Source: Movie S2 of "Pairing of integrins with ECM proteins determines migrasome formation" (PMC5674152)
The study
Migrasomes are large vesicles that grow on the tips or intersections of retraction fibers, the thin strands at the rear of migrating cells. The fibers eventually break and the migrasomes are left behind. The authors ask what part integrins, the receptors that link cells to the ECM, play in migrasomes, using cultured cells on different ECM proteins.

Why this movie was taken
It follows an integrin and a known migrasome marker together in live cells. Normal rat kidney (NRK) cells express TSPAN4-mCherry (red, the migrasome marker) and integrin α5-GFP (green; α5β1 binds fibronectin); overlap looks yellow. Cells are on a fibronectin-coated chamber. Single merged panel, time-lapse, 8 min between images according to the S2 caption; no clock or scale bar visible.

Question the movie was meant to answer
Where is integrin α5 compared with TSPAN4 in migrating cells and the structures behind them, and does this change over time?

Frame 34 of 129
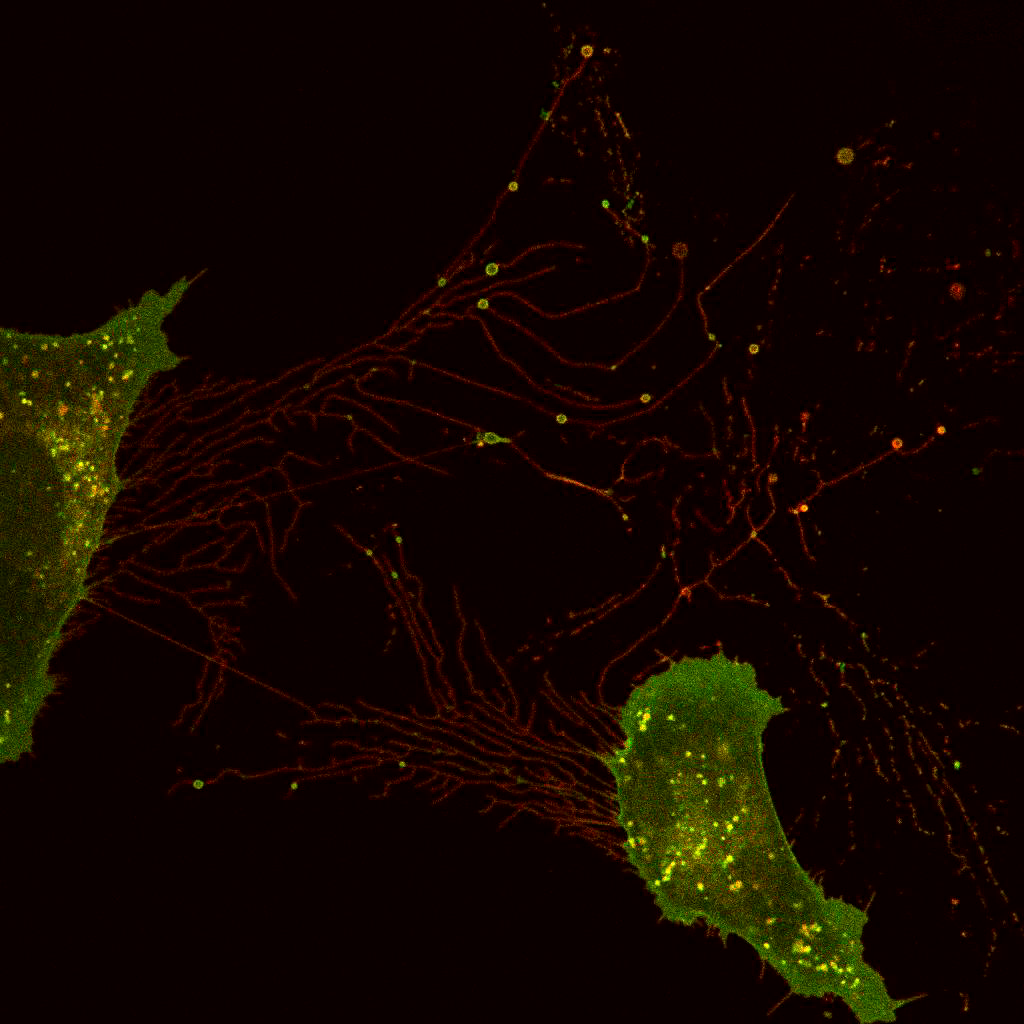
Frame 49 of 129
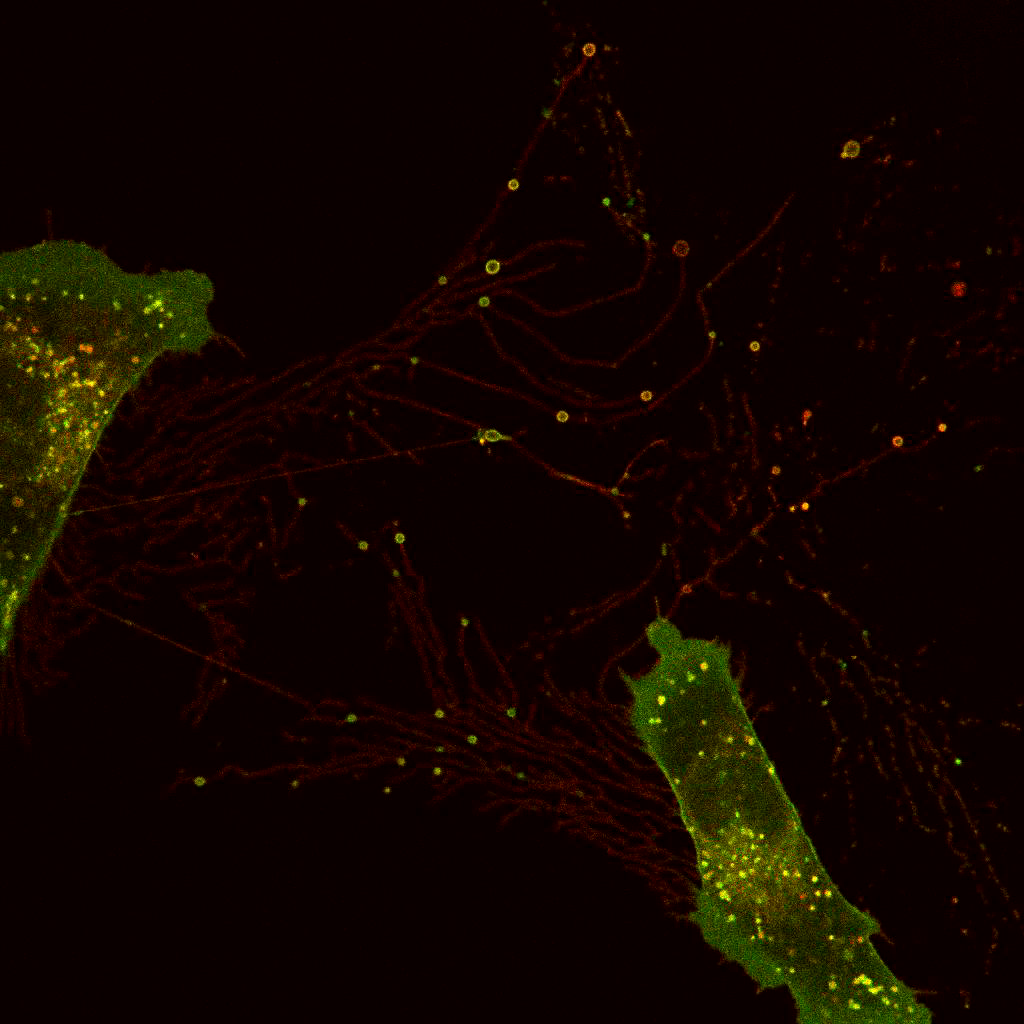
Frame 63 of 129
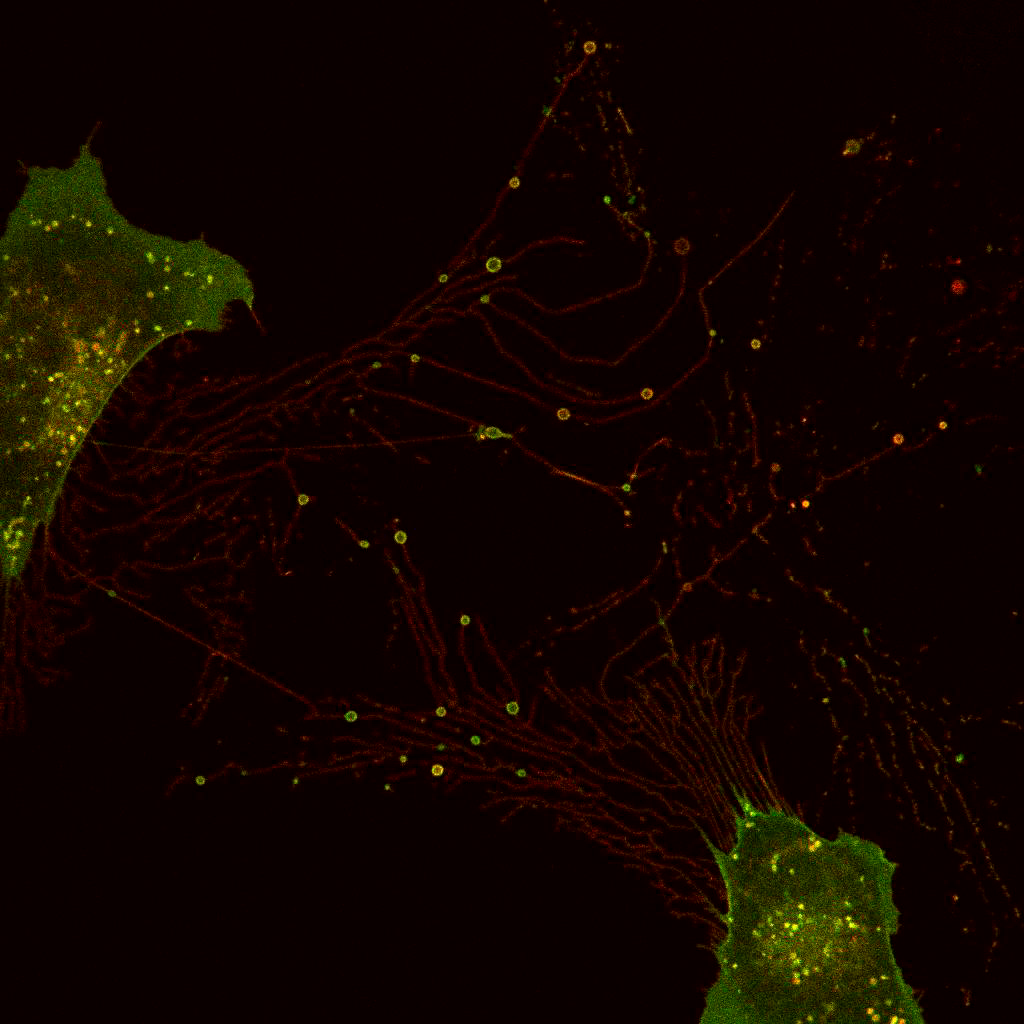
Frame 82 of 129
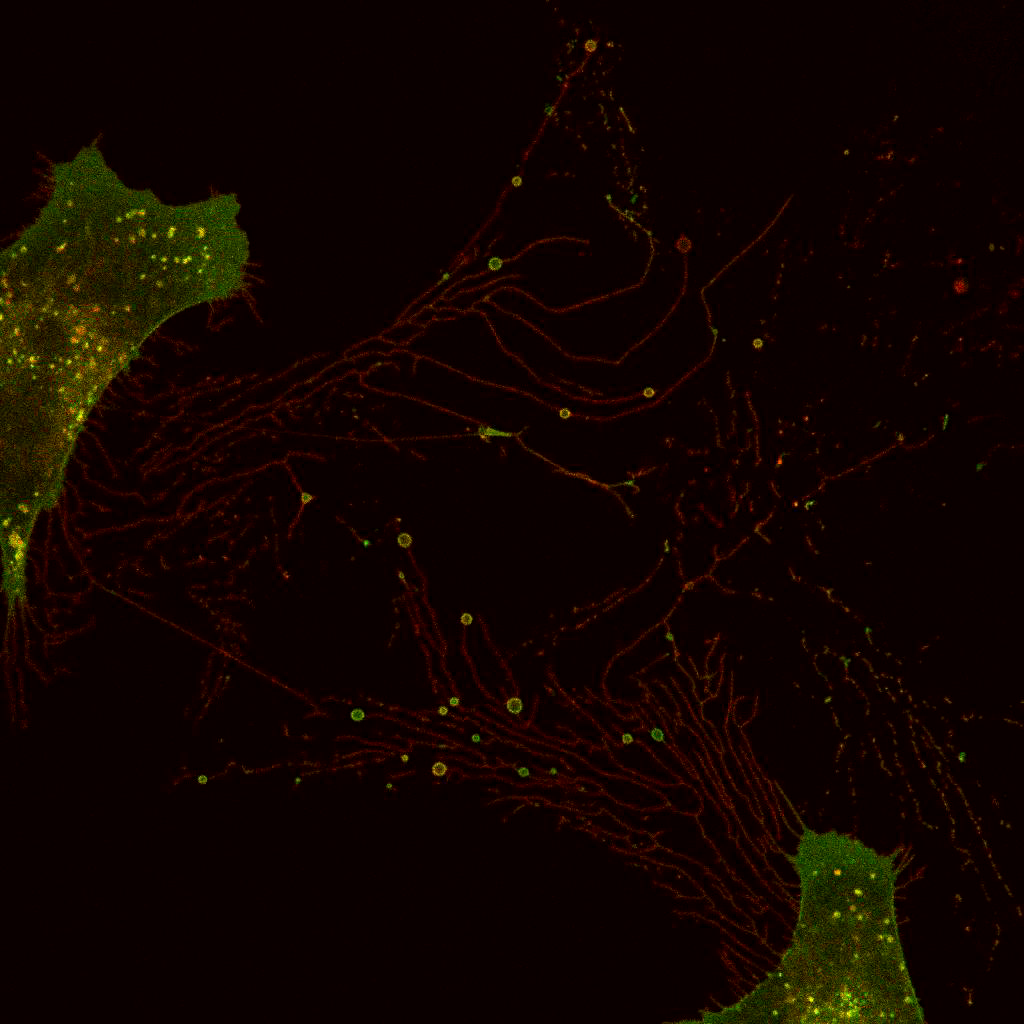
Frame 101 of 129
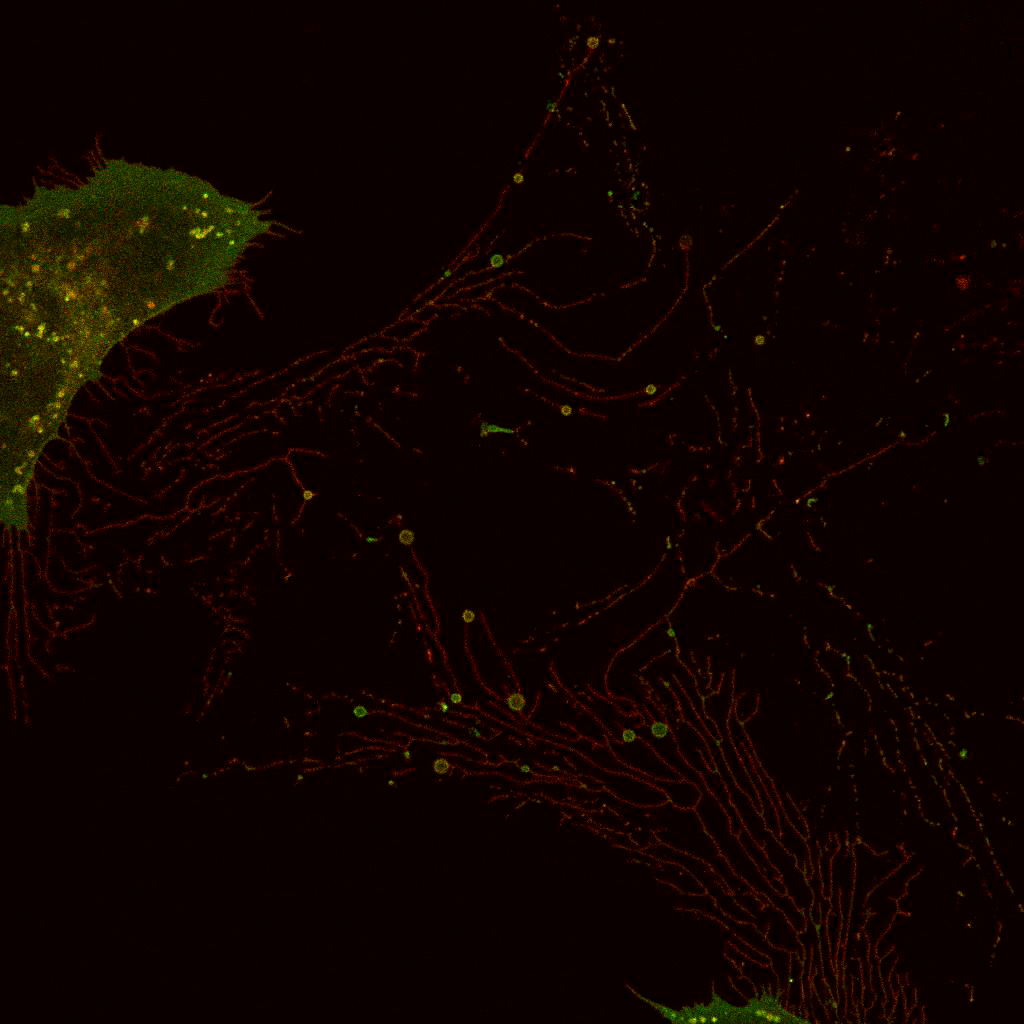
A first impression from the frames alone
Integrin α5 spots sweep along abandoned fibers after a delay, continuing as the cell leaves. Fibers look nearly bare of α5 spots when shed. Spots then appear first on older, distal parts and later nearer the cell, and one appears after the cell is out of view. A lag set by fiber age fits, but distance from the body, falling tension, or α5 draining back to the cell from proximal fibers would give the same pattern. The source is the key unknown: α5 already in the fiber membrane may cluster without new delivery.

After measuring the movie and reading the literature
Integrin spots follow a cell along abandoned fibers
Behind one crawling rat kidney cell, 28 of 30 new bright integrin α5 spots formed within about 80 minutes of their stretch of trailing fiber being exposed, so the spots follow the cell's path, and one formed when the cell was essentially out of the picture; where their integrin comes from is untested.

What is missing comes first. Nothing in this movie cuts a fiber, labels where α5 comes from or measures tension, and no second α5 movie exists. The result rests on one cell and 30 timed spots; the upper cell gave too few.

Behind that cell, α5 spots do form in order along its path. The movie has 27 distinct images, about 208 min. I recorded when each piece of fiber was uncovered and when each spot began. Position and onset correlate at 0.79. Part of this is automatic, since a spot needs a fiber; random onset already gives an onset-uncovering correlation of 0.42 against 0.73 observed.

The rate per fiber length is more informative: about 2 per 10^4 pixel-frames in the first 16 min, about 5 from 24 to 80 min, 0.5 later. 28 of 30 onsets fall within 80 min, against 62% of exposure. Late bleaching does not explain it: within the same images 17 of 19 onsets are on the younger fiber, 11.9 expected (P=0.0075). The delay at the start is weak: P=0.10, and a lower threshold removes it. "Window" describes the data better than "delay".

Age is not shown to be the clock. At equal age class, fiber beyond 160 px forms spots about five times as often (17 in 17008 against 6 in 30189), yet matching within frame leaves distance at z 1.8 and age at z -1.2.

The spots are migrasome sites: α5 rises first, TSPAN4 follows, many become rings, as the paper states and shows at one junction. One spot of 30 arises at a junction in the last image, with the cell essentially out of view. Out of view is not detached.

The source of the α5 stays open. Flat total green first suggested gathering from the fiber. The control spoke against that reading: fibers without new spots dim just as much (0.81 against 0.82), and the fan lost less total green than they did (0.95 against 0.81). Delivery from the cell, or faint clipped signal becoming visible, fits equally well.

In print the sequence is known: α5 before tetraspanin (PMC5674152), Rab35-driven recruitment of α5 (PMC10397319), small puncta near the cell and large migrasomes farther off (PMC9950420). The figures and supplement pages viewed carry no such timing. What remains new is a modest count: onset rate by fiber age in one cell.

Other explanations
1. Distance from the body or tension, as an added factor, 50%. For: at ages 24-80 min, 6 onsets in 30189 fiber-pixel-frames nearer than 160 px against 17 in 17008 beyond. Against: matched within frame and age the rank is 0.60, z 1.8; far fibers older than 88 min form almost none. Tension itself is untested.
2. Delivery of α5 from the cell along still-attached fibers, 45%. For: net green gain. Against: one junction spot arises with the cell essentially gone from view, but attachment below the frame cannot be seen.
3. Tail-retraction pulses, 25%. Grouping at images 7-9, 14-15 and 20-22 is not significant (P=0.14).
4. Detection lag: contributes to the initial delay, 60%; sole cause of the whole pattern, 10%, since it cannot make the shutdown.
5. Draining of α5 from near fibers back to the cell, 15%: no test isolates it.
6. Bleaching, focus or drift artefact, under 5%: the same-image control holds and spots grow into rings.
7. Sites preset under the cell by SMS2 foci: compatible, not testable here.

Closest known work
Nearest, PMC5674152 (source, opened): same movie, α5 puncta precede TSPAN4; one site shown, no population timing.
PMC10397319 (opened): PIP5K1A, PI(4,5)P2 and Rab35 recruit α5 to formation sites; Rab35 starts diffuse and concentrates at branch points. No fiber-age order in the passages read.
PMC9950420 (opened): small TSPAN4-poor puncta nearer the cell, large migrasomes farther away; nearest to the sweep, with a membrane dye and not α5, and no onset rate by age in the passages read.
PMC11900186 (opened): bulges prefer junctions when tension rises, opposite in sign to "falling tension".
PMC11473597 and PMC12408842 (reviews, opened): sites set by SMS2 at the cell front, then α5, then tetraspanins.
Left as new: only the count of α5 onsets by fiber age, with its drop after about 80 min, in one cell. The original 2015 and 2019 migrasome papers were not opened.

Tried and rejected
Redistribution inferred from constant total green: withdrawn, because fibers in a region without new spots dim equally (0.81 against 0.82). Onset-uncovering correlation as proof: the null already gives 0.42, and the median age (P=0.115) and early fraction (P=0.38) do not differ from the constant-rate null. Sharp initial lag: not significant, threshold-dependent. Bursts: P=0.14. Age against distance: unresolved; the age rank at matched frame and distance is 0.43, z -1.2, so no support for age as a separate driver. A check lost 3 late events to mask errors; the mask was repaired in a check (30 events kept). Late distances in checks and the old-fan ridge readout (all zeros) are not used. One late onset (y661 x421, about 152 min) is a collapsing fiber end. On fragmented, probably severed fibers at upper right I noticed no new ring-forming spot by eye, not counted; this does not favour spot formation on severed fibers.

